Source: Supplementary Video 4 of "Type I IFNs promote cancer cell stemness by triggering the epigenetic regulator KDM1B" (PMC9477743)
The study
The authors treat mouse and human cancer cells with type I interferon or immunogenic chemotherapy, sort subpopulations by surface markers, and test their stem-like features and how immune cells respond to them.

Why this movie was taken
It is part of a test of how immune cells behave towards cancer cells in a microfluidic device. Splenocytes from C57Bl/6J mice (2 million) and mouse AT3 breast carcinoma cells (50,000) were loaded in separate chambers joined by channels. The AT3 cells here are the sorted CD133+ CD44+ CD24-low fraction (CD24L), which the authors call cancer stem cells induced by immunogenic cell death; the paper notes that they are nonadherent and mostly out of focus. Companion movies use unsorted parental AT3 cells. This is a single-panel crop from the longer Video 2. In that recording both loading chambers lie outside the view, splenocytes at bottom right and cancer cells at bottom left; where the crop lies is not stated. The frames are grey, with no visible colour marker, clock or scale bar. The original recording took one picture every 2 min for 72 h; which part is shown is not stated.

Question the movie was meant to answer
Do splenocytes approach and contact these cancer cells, and if so, how long do contacts last?

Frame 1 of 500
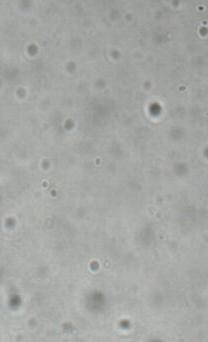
This device sets two living populations apart and lets them meet. Splenocytes, a mix of B cells, T cells, NK cells and myeloid cells, can migrate through channels toward AT3 carcinoma cells sorted as CD133+ CD44+ CD24-low. AT3 derives from C57Bl/6 mice, so the pairing is syngeneic, and attraction should depend on tumour cues such as chemokines or danger signals rather than on foreign MHC. In other work, motile lymphocytes and NK cells polarise, crawl, pause on a target and, if activating receptors engage, hold it in a stable synapse for minutes to hours; weak or inhibitory engagement gives brief touches. The experiment asks which pattern these stem-like cells provoke. Matched to the longer recording, this field lies on the splenocyte side of the channels, near that side's outer edge, from about 3 h onward at 2 min per frame.

At the start, the cells are sparse, round and mostly solitary. None shows a clear leading edge or spread, adherent outline, and many are blurred at different heights. The large, dark, haloed cell in the close-up is a candidate AT3 cell, but on this side of the device it could also be a large splenocyte such as a macrophage. The smaller round cells could be early-settled splenocytes, tumour cells or dying cells, and the tiniest bodies may be debris. The haloed cell has neighbours nearby but none clearly attached, so no sustained contact is evident yet. A single frame cannot show who is migrating.

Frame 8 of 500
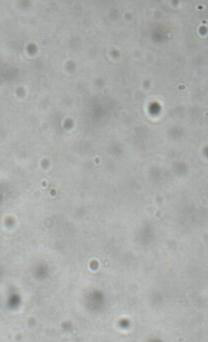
Movement here is mostly cells entering the imaged depth, with no sign yet of an immune search. Two broad, blurred bodies darken over the first few frames and then change only slowly, one near the large haloed cell's end of the field and one among the cells at the opposite end. A fainter one emerges later, below the haloed cell. Neighbouring cells keep their sharpness, so a refocus is unlikely to explain this. These are probably nonadherent cells, possibly AT3, settling or drifting in through the fluid. They gain contrast in place, without a lateral track, which argues against crawling, though arrival between frames cannot be excluded.

The haloed candidate AT3 cell and the small round cells hold their relative positions, and none polarises or extends a leading edge. The shared slight shift is stage drift. Resting lymphocytes are typically round like this, but so are floating tumour cells and dying cells, so stillness here says nothing yet about a response to a tumour cue. No new contact has formed, and overlapping blurs at different heights would not count as one.

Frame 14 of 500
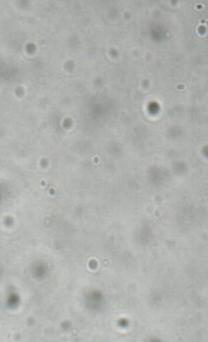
The cells stay in place and show no sign of a search or an attack. The haloed candidate AT3 cell, its blurred neighbours and the small round cells keep their spacing and round outlines, apart from a slight shift they all share. In other work, activated T cells crawl several micrometres a minute, so one 2 min interval should reveal a crawling cell. Even a resting, unattached lymphocyte should jitter: rounded naive T cells without a stimulus show only Brownian diffusion [PMC10562802], which for a cell this size is a good fraction of its diameter in 2 min. The sharp cells move relative to one another by only about 2% of a diameter per frame. They are therefore probably stuck to a surface or held in place, whatever their state of activation.

The tiny bodies also stay put, including the close pair, although free particles that small should jitter still more. Closeness alone does not mean binding when everything is held. The faint body below the haloed cell darkens slightly more without moving sideways, which fits a slow change in height. No new contact forms, so there is no contact duration to measure yet.

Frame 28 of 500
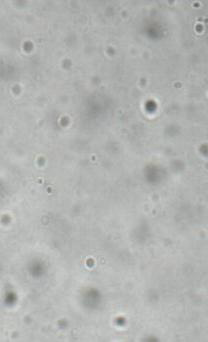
No cell in view behaves like a migrating splenocyte yet. The haloed candidate AT3 cell stays round and isolated, and the small round cells around it keep their spacing, with no leading edge and no track of their own beyond the shared drift. Immobility lasting this long makes a brief pause in crawling less likely, and the lack of even thermal jitter makes attachment or trapping the simplest reading. Whether these held cells are splenocytes, tumour cells or dying cells remains open, so they cannot show how splenocytes respond to AT3.

The main progressive change is in the broad body below the haloed cell, which nearly doubles its contrast beside a smaller blurred neighbour. It probably continues to change height, as a nonadherent cell could. Sharp cells gain contrast too, but only slightly, so a slow focus shift can contribute little of this. Its blurred edge nears the neighbour's, but their centres do not converge, so this is not evidence of a contact.

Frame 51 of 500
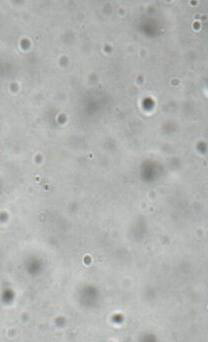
No splenocyte has visibly arrived or begun a search. The haloed candidate AT3 cell and the small round cells keep their spacing and smooth outlines, and all share the same slow stage drift. This interval adds 46 min, longer than the pauses of a typical crawling lymphocyte. Attachment or physical trapping therefore remains the likeliest explanation for the still cells, and it is equally compatible with quiescent, dying or healthy ones. The candidate AT3 cell also shows no blebbing or shrinkage, so there is no visible sign of killing.

The broad body below it darkens a little more, mainly early on, then nearly levels off without its centre approaching the smaller neighbour. A floating cell settling to a stable height would fit, but the sharp cells also gain contrast and the tiny bodies change their rings, so part of this is probably a slow focus change. The brightening at the field's edge beyond the haloed cell is probably another cell's halo carried into view by drift, not an arriving splenocyte. No contact has begun.

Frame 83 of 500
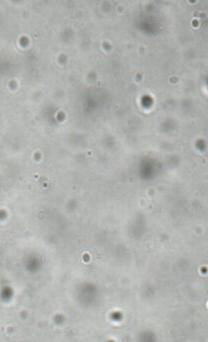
One cell is now moving independently, the first in this movie, and it is probably a splenocyte arriving from outside the field. A small, dark, haloed cell appears at the field's margin around frame 72 beside a blurred round cell, then travels along that margin, covering roughly 1.2–1.5 of its own diameters per frame in a nearly straight line at an even pace. For a cell about 7 µm wide, that is around 5 µm per minute, within the range known for crawling lymphocytes but equally possible for a cell carried by a very slow current. Its stationary neighbours do not decide between these, because attached cells would not reveal flow, and the mover stays round with no resolved leading edge.

Its apparent touch with the blurred cell lasts only a frame or two, and the two may lie at different heights. It keeps to the margin, well away from the haloed candidate AT3 cell, which remains round and uncontacted. The medium therefore does not immobilise every cell, so the stillness of the others probably reflects local attachment.

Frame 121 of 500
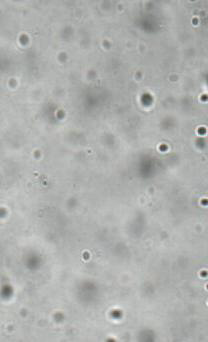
Several small, dark, haloed cells, probably splenocytes, are now travelling the same way along the field's margin, so the lone mover was the start of a stream. The margin cells cover about 1.0–1.4 diameters per frame on nearly straight tracks. One cell veers inward and slows from about 0.7 to 0.4–0.6 diameters per frame. It slows before drawing level with the haloed candidate AT3 cell, passes it across a clear gap and continues without pausing or turning back.

The stream runs parallel to the margin rather than across the chamber toward the channels and the tumour side. A shared direction could reflect a chemical cue, but a slow current or sedimentation explains it at least as well: the movers stay round, with no resolved leading edge, and they move faster at the margin than farther in, as a flow profile would produce. The inward cell's slowing therefore does not show recognition.

A margin cell's overlap with a blurred round cell does not persist, and the inward cell now nears the broad blurred body, probably at a different height. No lasting contact is established.

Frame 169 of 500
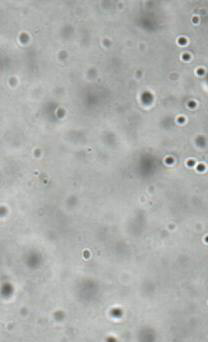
More probable splenocytes join the stream, about eight by the end, and one makes the first apparent touch on the haloed candidate AT3 cell. It veers inward, meets the cell's halo around frames 155–158, barely advances for one frame, then leaves at about 0.6–0.8 diameters per frame. Any contact lasted under about 10 min, so there is no capture; this cell may present no strong stop signal, or the two may lie at slightly different heights.

Neighbouring movers advance at different rates and swerve separately, but this does not prove crawling. Their sideways steps are about a fifth of a diameter per frame and keep no direction from one frame to the next, no more than thermal jitter would give round, unattached cells, while the shared advance has slowed since the stream began. Drift in a weakening current plus Brownian motion would fit; rounded, unresponsive naive T cells behave this way in other devices [PMC10562802]. Two travel as a pair, touching on and off for about a dozen frames, then separate.

One splenocyte stops at the margin at about frame 127 and has stayed 84 min. No sharp target touches it, so it may be stuck or bound to an out-of-focus cell. Another mover now lies beside it, probably a splenocyte–splenocyte encounter.

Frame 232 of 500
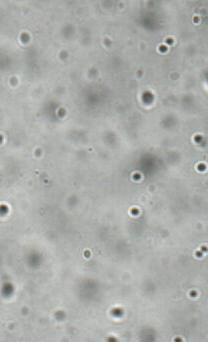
The splenocytes pass the haloed candidate AT3 cell repeatedly, and the closest pass shows how misleading an overlap can be. One probable splenocyte meets its upstream edge at frame 199, slides straight across the middle of its image and is clear on the far side by frame 207, all at about half a diameter per frame. Cells at the same height could not pass through each other, so it almost certainly went over or under, with at most a graze and no arrest. Earlier, one of a pair skirts the same cell around frames 184–187 without stopping. The candidate AT3 cell stays round and unblebbed, so these passes neither support nor exclude an inhibitory signal.

The stream swells to about thirteen cells near frames 201–221, with pairs forming and loosening en route. The arrested margin splenocyte still holds its place, 3.5 h by now, while others gather beside it and leave, so local trapping is likely.

At the opposite margin, a blurred cell abruptly turns dark and sharply haloed at frames 200–202 and stays so. The dark body slides in over one or two frames, so a splenocyte has probably settled on or over that cell; this is the one possible lasting contact.

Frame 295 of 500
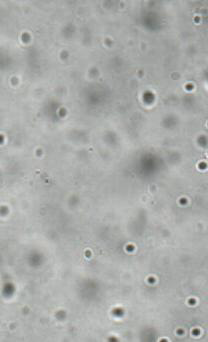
The one possible lasting contact ends, and the haloed candidate AT3 cell gives its first brief hold. At the margin opposite the stream, the dark, haloed body leaves by frame 260, the original blurred cell is back unchanged, and a small mover, probably the same cell, departs at about one diameter per frame. This favours a splenocyte that sat on or over that cell for about 59 frames, or 2 h. It leaves roughly twice as fast as the stream, perhaps carried by faster fluid there or at another height. Neither killing nor the blurred cell's identity as AT3 is shown.

At the candidate AT3 cell, one of two paired splenocytes reaches the edge at frame 242, stays almost still there for about 6 frames (12 min) while its partner moves on past, then slides across the cell's image and is clear by frame 252. The whole encounter lasts about 20 min. The halt is longer than jitter should give, so weak adhesion or simple obstruction is likely, but the splenocyte does not stay. The candidate AT3 cell remains round and unblebbed.

The stream keeps flowing, now at just under half a diameter per frame, yet the arrested margin splenocyte has stayed about 5.6 h, which still fits trapping.

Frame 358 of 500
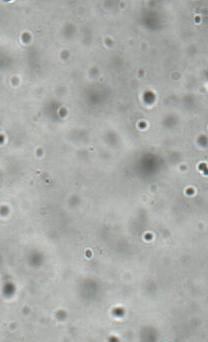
The splenocytes keep meeting the candidate AT3 cell without committing to it. A mover turns inward, stalls just short of the haloed cell at about frames 335–342 (roughly 15 min) with a narrow gap, then overlaps its edge from frame 343, slides past and is clear by frame 351. The overlap lasts about 16 min. It lingers again just beyond, before moving off. The stalls could be weak adhesion or obstruction, but there is no synapse-like arrest, and because the two images overlap, height may still separate the cells. The candidate AT3 cell stays round and unblebbed.

Others behave similarly: one skirts the broad blurred body without pausing, and another reaches a stationary haloed cell farther along the stream at frame 315, crosses its image, lingers at its far edge and leaves by frame 325, about 20 min in all. Near the arrested margin splenocyte, now held about 7.7 h, movers bunch and go around, which suggests a local snag. The shared advance has fallen to about a third of a diameter per frame, and fewer movers are in view by the end, about four, so supply and transport both appear weaker.

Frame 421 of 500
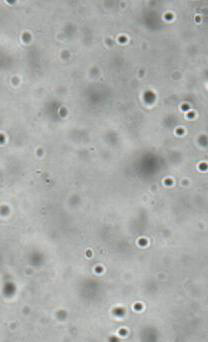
The splenocyte stream recovers, so the earlier thinning was probably a gap in supply: about ten probable splenocytes are moving by the end, against about four at the start. None is caught touching the haloed candidate AT3 cell, which stays round and unblebbed. The splenocyte that last passed it keeps going without turning back, which argues against capture or local attraction.

One new arrival loiters at the edge of a broad blurred body at the upstream end from about frame 388 to 404 (32 min), edging back as well as forward, then leaves. Another meets the stationary haloed cell farther along at frame 385, shifts around over its image, slips past and is clear by frame 399, about 28 min and the longest encounter so far with that cell. Both could be weak adhesion or chance, and heights may differ.

The shared advance is now only about a quarter of a diameter per frame, no larger than the cells' random steps. Stops and small reversals are therefore expected even for passive, jittering cells and are not evidence of crawling. A slight sideways drift takes the cells toward the channels, which could be weak attraction, spreading or current. The arrested splenocyte is still held, about 9.8 h.

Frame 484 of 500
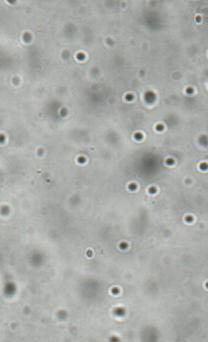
The splenocyte stream thickens, to about thirteen probable splenocytes in view, and two of them test the haloed candidate AT3 cell at close range. The first touches its halo at about frames 461–463, then hovers just beyond it, across a narrow gap, for another 14 frames or so before drifting off. The second closes in more slowly, touches its halo at frames 474–476, or about 6 min, backs off and then lingers beside it with a gap until the end. Neither touch lasts 10 min. The lingering need not be recognition, because the stream's shared advance is now smaller than the cells' random steps and they loiter elsewhere too. The candidate AT3 cell stays round and unblebbed.

Two splenocytes stay paired from about frame 438 to 471 (roughly an hour), touching on and off as they advance, then separate beyond the broad blurred body. Encounters between splenocytes can therefore last longer than their visible touches on the candidate target. Another splenocyte overlaps the stationary haloed cell downstream at about frames 453–462 and leaves after some 20 min. The cells continue to spread from the margin toward the channel side. The arrested splenocyte remains held, about 11.9 h.

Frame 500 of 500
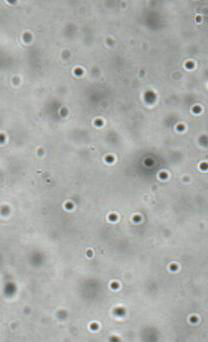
The splenocytes keep drifting past one another and past the larger cells. The one beside the haloed candidate AT3 cell lingers across a gap until about frame 492, then moves off without touching it again, so its earlier brief touch led to no attachment. The candidate AT3 cell stays round and unblebbed.

Other encounters are short too. Two splenocytes touch at frames 486–487 and have parted by 488. Another meets the stationary haloed cell downstream at about frame 488, slides along its side and is clear by frame 494, about 10 min. One loiters at the edge of the broad blurred body, then creeps away, while a second travels over its centre by the end. Because that body stays blurred, the second splenocyte is probably crossing at another height.

About fifteen splenocytes now share the same slow overall direction, each with its own random steps. A weak current with Brownian jitter is enough to explain this, although feeble crawling or attraction cannot be excluded. Transit therefore continues without lasting arrest on candidate targets, and the movie cannot say whether a stop signal is absent, inhibitory or never tested. The trapped splenocyte remains, about 12.4 h. Cell identities and unseen contacts at other heights stay unresolved.

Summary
Splenocytes in this device can respond to tumour cues by migrating and, on meeting an AT3 cell, either arrest in a synapse or move on. The field lies on the splenocyte side of the channels, near its outer edge, from about 3 h to 19.7 h of the run (2 min per frame). The round cells present at the start stay fixed, without even thermal jitter, so they are probably attached or trapped. The first probable splenocyte enters at about frame 72 (2.4 h into the movie). A stream follows, reaching about thirteen cells near frames 201–221, thinning to about four by frame 358 and growing to about fifteen by frame 500. The cells stay round and share one direction, mainly along the margin, at about 1.2–1.5 diameters per frame at first and only about 0.2 at the end. Over this drift they make random steps of about a quarter diameter with no memory of direction. A weakening current plus Brownian motion explains this without crawling, as in unresponsive, rounded naive T cells [PMC10562802]; weak attraction is not excluded, because the cells also drift slowly toward the channels. They pass the haloed candidate AT3 cell repeatedly without staying, and it remains round and unblebbed. No killing was visible. One splenocyte stays at the margin from frame 127 to the end (12.4 h), probably trapped.

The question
Partly answered. Probable splenocytes come close to candidate cancer cells, but selective attraction is not shown. At the haloed cell, apparent contacts occur at frames 155–158, 199–206, 242–251, 343–350, 461–463 and 474–476, lasting about 6–20 min each. In at least two of them the splenocyte slides across the cell's image, so part of each overlap is at another height; the second also includes a 12 min halt at the edge. Encounters with a stationary haloed cell downstream last about 10–28 min. The exception is a dwell of about 59 frames (2 h, frames 200–258) on a blurred cell of unknown identity. Visible contacts are thus mostly transient. In the companion detail with parental AT3 cells, by contrast, a cluster of small round cells stays against spread tumour cells for at least 150 frames (5 h), and those cells later retract. That detail lies on the tumour side, however, so location as well as cell type differs, and without markers the haloed cell here is not proven to be AT3.

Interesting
The splenocytes' speed falls about fivefold or more over the movie while their random jitter stays the same. Crawling cells that lost their drive should lose both. I think a decaying current between the wells is the likelier transport, with moderate confidence. Tracer beads would test for flow, and killed splenocytes, chemokine-receptor blockade or an empty tumour chamber would test for attraction.

Splenocytes sometimes travel as pairs, touching on and off for about a dozen frames around frames 153–164 and for about an hour at frames 438–471, then separate. They may adhere weakly or simply share a path. Pairing compared with chance in simulated drifting, jittering tracks, and integrin blockade, would test it.

One splenocyte halted about 12 min at the candidate AT3 cell and another dwelt about 2 h on a blurred cell before leaving, whereas the margin cell never left. The first two may be reversible engagement or obstruction, the last trapping or binding to a hidden cell. Confidence is low. Labelled targets, three-dimensional imaging, and calcium and death reporters would separate these possibilities.

